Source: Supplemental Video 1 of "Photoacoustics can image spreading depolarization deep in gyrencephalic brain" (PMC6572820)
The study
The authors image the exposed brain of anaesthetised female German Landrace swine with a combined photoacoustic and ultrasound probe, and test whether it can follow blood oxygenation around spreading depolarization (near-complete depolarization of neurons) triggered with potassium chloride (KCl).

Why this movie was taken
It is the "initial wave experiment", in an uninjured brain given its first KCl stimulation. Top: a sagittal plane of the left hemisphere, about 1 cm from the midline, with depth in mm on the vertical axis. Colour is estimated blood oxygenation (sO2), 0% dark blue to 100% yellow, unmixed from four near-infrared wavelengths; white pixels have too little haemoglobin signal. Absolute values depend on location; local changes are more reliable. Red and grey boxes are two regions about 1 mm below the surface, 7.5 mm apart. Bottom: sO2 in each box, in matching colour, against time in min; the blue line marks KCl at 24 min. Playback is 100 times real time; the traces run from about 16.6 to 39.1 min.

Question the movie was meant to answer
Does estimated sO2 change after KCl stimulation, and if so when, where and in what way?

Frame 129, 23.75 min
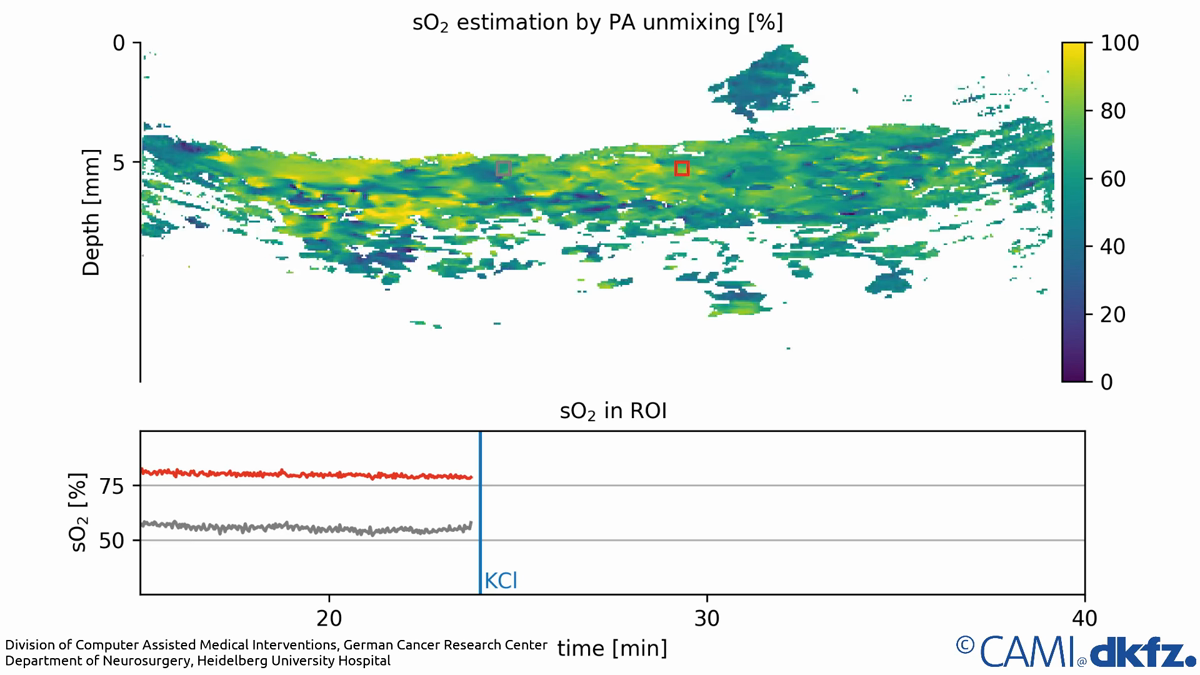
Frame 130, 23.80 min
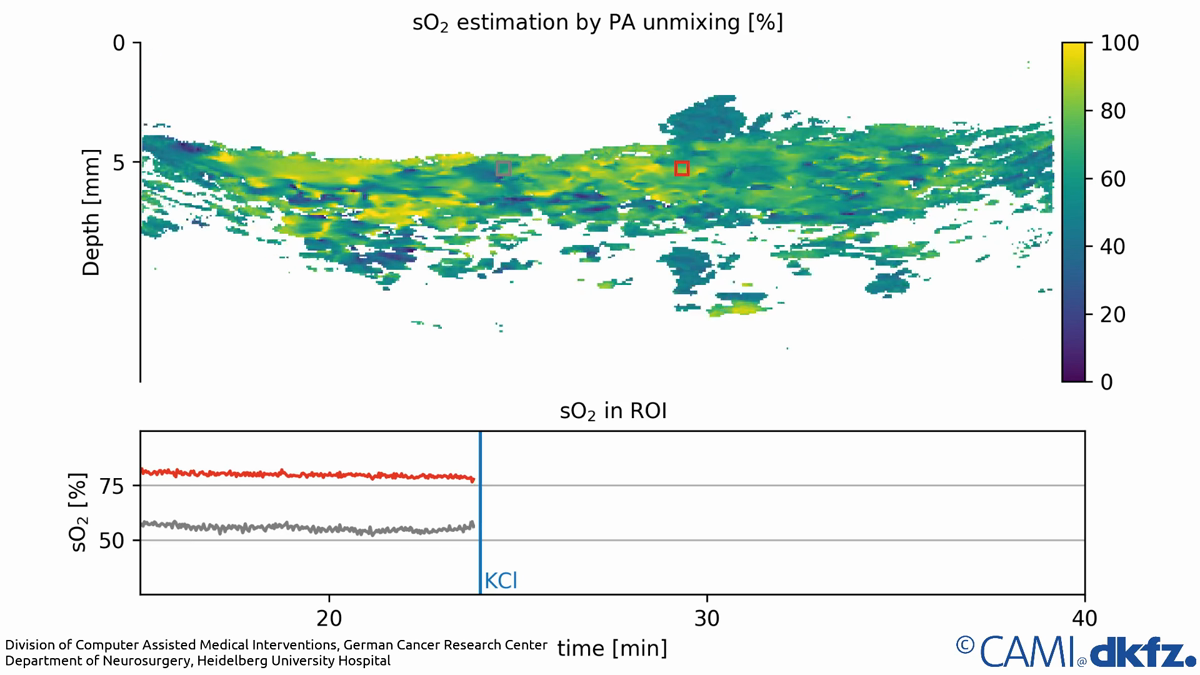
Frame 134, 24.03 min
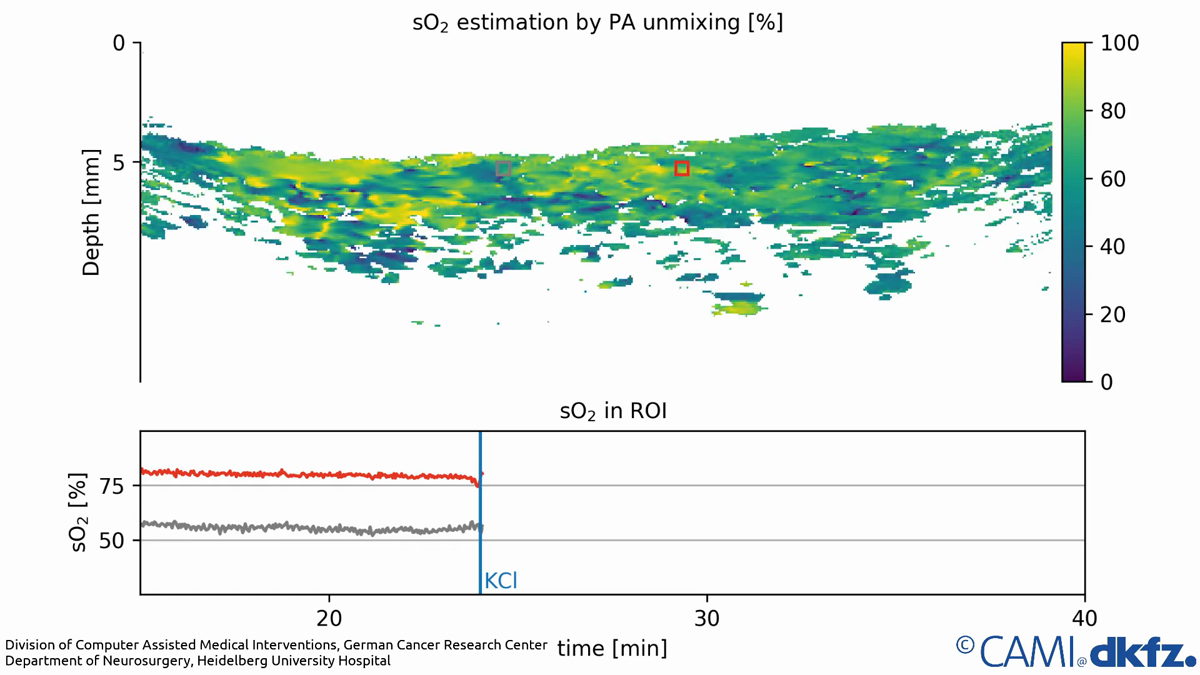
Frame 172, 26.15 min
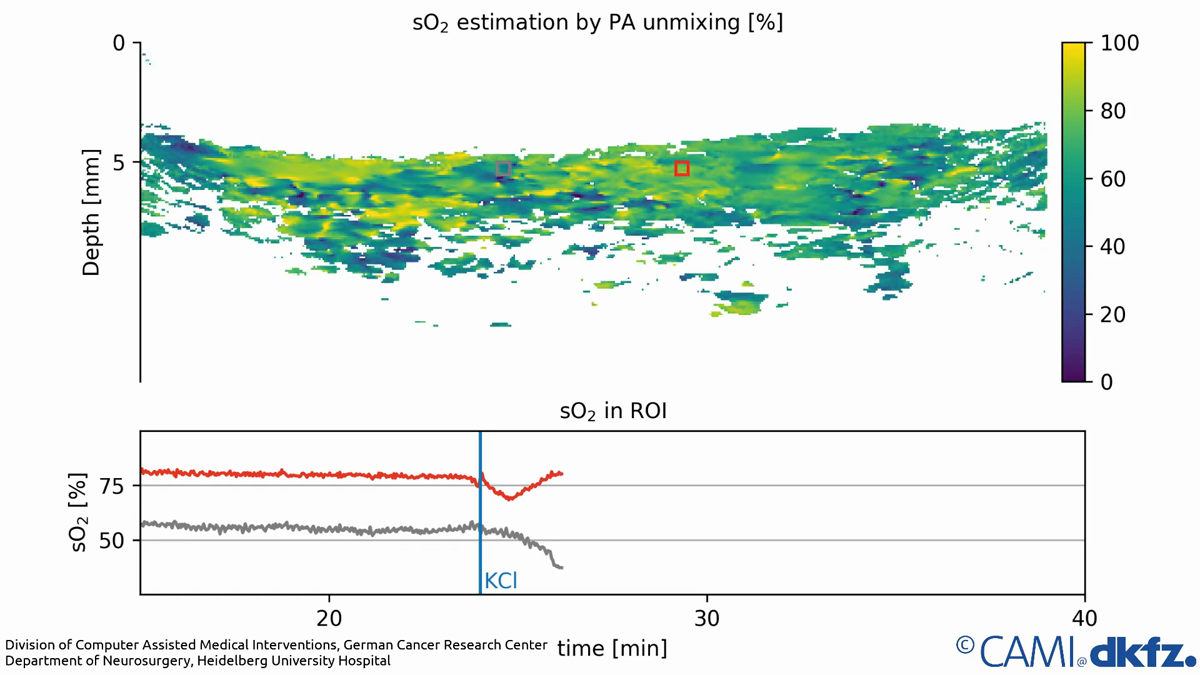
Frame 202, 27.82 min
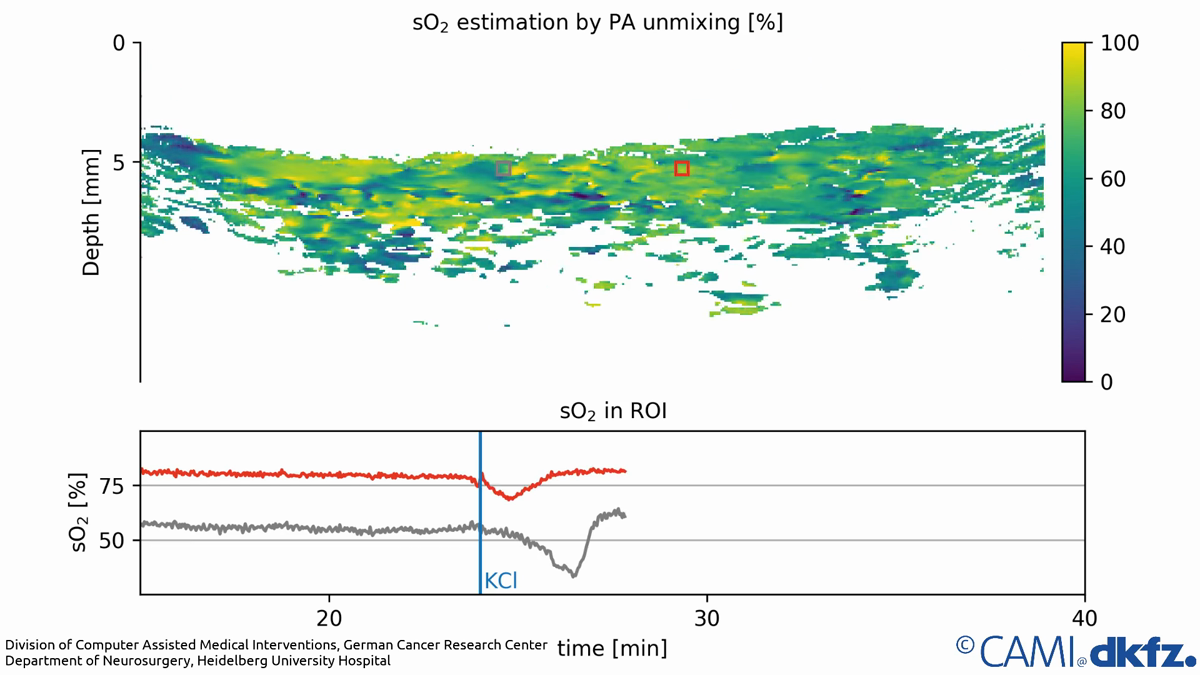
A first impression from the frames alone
The distant region starts losing oxygen almost with KCl, so its onset delay does not match its trough delay. Frames: the nearer region falls from about 80% to 69% in roughly 0.8 min. The distant region begins to sag within about half a minute to a minute of KCl, is already in the upper 40s by about 25.6 min, then plunges to 33-34% at about 26.5 min. The troughs are 1.7 min apart, but the onsets are much closer. Simple travel of one waveform at about 4.4 mm/min would put the distant onset near 25.7 min. Inference: something reaches this region ahead of the depolarization, such as constriction conducted along pial arteries, blood diverted to neighbouring tissue, venous blood draining from the depolarized zone through the box, or mechanical change after contact. Established: vascular changes can extend beyond depolarized tissue.

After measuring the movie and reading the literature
Slow oxygen dip before the main wave
In the far measuring spot of a pig brain, blood oxygen began to drift down about half a minute after the potassium stimulus and plunged more than a minute later; the two patches beside that spot do not show the same drift, and whether blood vessels or imaging effects cause it could not be tested.

When potassium chloride triggers a spreading depolarization, blood oxygen falls as the wave arrives and then overshoots. The first reader noted that the far box begins to fall too early for one travelling waveform. No saline touch, electrode at the boxes or vessel diameter exists in these data, so the cause stays untested.

The observation holds in the movie. The far box begins a slow sag near 24.5 min (24.25-24.68), loses about a quarter of its eventual fall, then plunges around 25.8 to 34% at 26.46. The delay from the near box is 0.7 min at 10% of the fall but 1.5-1.7 min from half-fall to trough. It is not quite 'almost with KCl', and in the paper's own Fig. 3a the sag looks later, about 25 min, which shrinks the mismatch.

The near box is a poor clock. The earliest minima lie 2-4 mm to its other side, and it dips before KCl with the needle in view. On the right and close to the stimulus, onset and trough move outward together, as one wave would. On the left the picture is less clean: small dips at 9-13.5 mm (43 patches) begin early and bottom late, and nine further patches start before KCl.

Is the early loss local? Neither of the two adjacent patches shares it, and 0 of 32 nearby patches lost 4%. Yet five of nine millimetre-scale bins on the left fell slightly below every baseline window, by under 1%. Variation between patches also more than doubled, in both directions. A vessel, partial volume on a dark-bright border, or gradual image change could each contribute.

In a second animal, both boxes show a shoulder before the plunge, about 8% and 4% of saturation, so three of four first-wave traces have one. Fitted shoulder onsets coincide although the plunges are 0.92 min apart, but simple thresholds put the onsets 0.4-0.5 min apart, and only 5 of 13 columns ahead of the wave had lost 2%. Total haemoglobin falls early in one box and rises in the other, which speaks against constriction as a shared cause.

The paper plots these shapes but times only minima. Early constriction before hyperaemia is known from rat Doppler imaging. I conclude that the early sag is real in the trace, that a vascular signal ahead of the wave is possible but weakly supported, and that mechanism is undecided. Onset maps with electrodes and a saline touch would settle it.

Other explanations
Likelihoods are for a main contribution to the grey sag and overlap.
1. Conducted arterial constriction ahead of the front, about 15%. For: shoulder in 3 of 4 first-wave box traces (not main-movie red); HbT falls early in Video 2 ROI 2 (Fig. 5c, by eye). Against: HbT rises in ROI 1 up to its plunge; 0 of 2 neighbouring patches sag in the main movie.
2. Diverted flow or venous drainage, 15-20%. For: dark, low-oxygen patch; ROI 1 HbT rise. Against: no vessel identity, no flow data.
3. Motion, swelling, fluence or unmixing, about 30%. For: early patch change has 2-3 times the null SD, in both signs; mask and texture drift; authors describe swelling and fluence shifts. Against: sag is monotonic and joins the plunge; no whole-pixel shift at the grey box until after 27 min (subpixel shift not tested).
4. Needle contact, about 5%. For: red dips before KCl. Against: grey is 56.6% in the bin from 23.75, not lowered; Video 2 shoulder starts about 2.5 min after KCl.
5. Oblique or out-of-plane arrival, 10-15%. One sagittal plane; lateral electrodes show their shifts later (about 29 and 32.5 min by eye), so neither supported nor excluded.

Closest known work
Nearest opened besides the source: PMC9714680 (passages), rat KCl-evoked spreading depolarization by ultrafast Doppler: blood volume first falls 9.5%, attributed to transient constriction, then rises; 1 of 12 episodes lacked the first phase. Same: early vascular loss before rebound. Differs: blood volume, rat, no onset-versus-trough comparison.
PMC6572820 (source, opened): plots the traces, times only the minima. 
PMC3743836 (passages): used only for its reference to Chang et al. 2010, Brain. Brennan et al. 2007, J Neurophysiol, is cited in PMC9714680. Neither was opened; leads by title only.
PMC7393358: opening seen in search only (heterogeneous KCl-evoked waves).
Left as new: only the onset/trough mismatch measured in pig photoacoustic traces. Eight searches found no report of it, with weak matching.

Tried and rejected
Whole-pixel shift under the grey box: none to 27 min, rejected as sole cause. Needle as cause of the grey sag: grey not lowered. My earlier statement that the sag is confined to the box is withdrawn: bin means show a weak diffuse loss and five patches at 16.5-18 mm fall slowly. My earlier statement that left-side means have mixed sign is corrected: 7 of 9 are negative. First colour inversion of Video 2 used wrong colour-bar rows (discarded; redone); percentages of the Video 2 traces in a check were mis-scaled and corrected in a check (times unaffected). Later cluster waves not measured, because each starts on the recovery of the last.

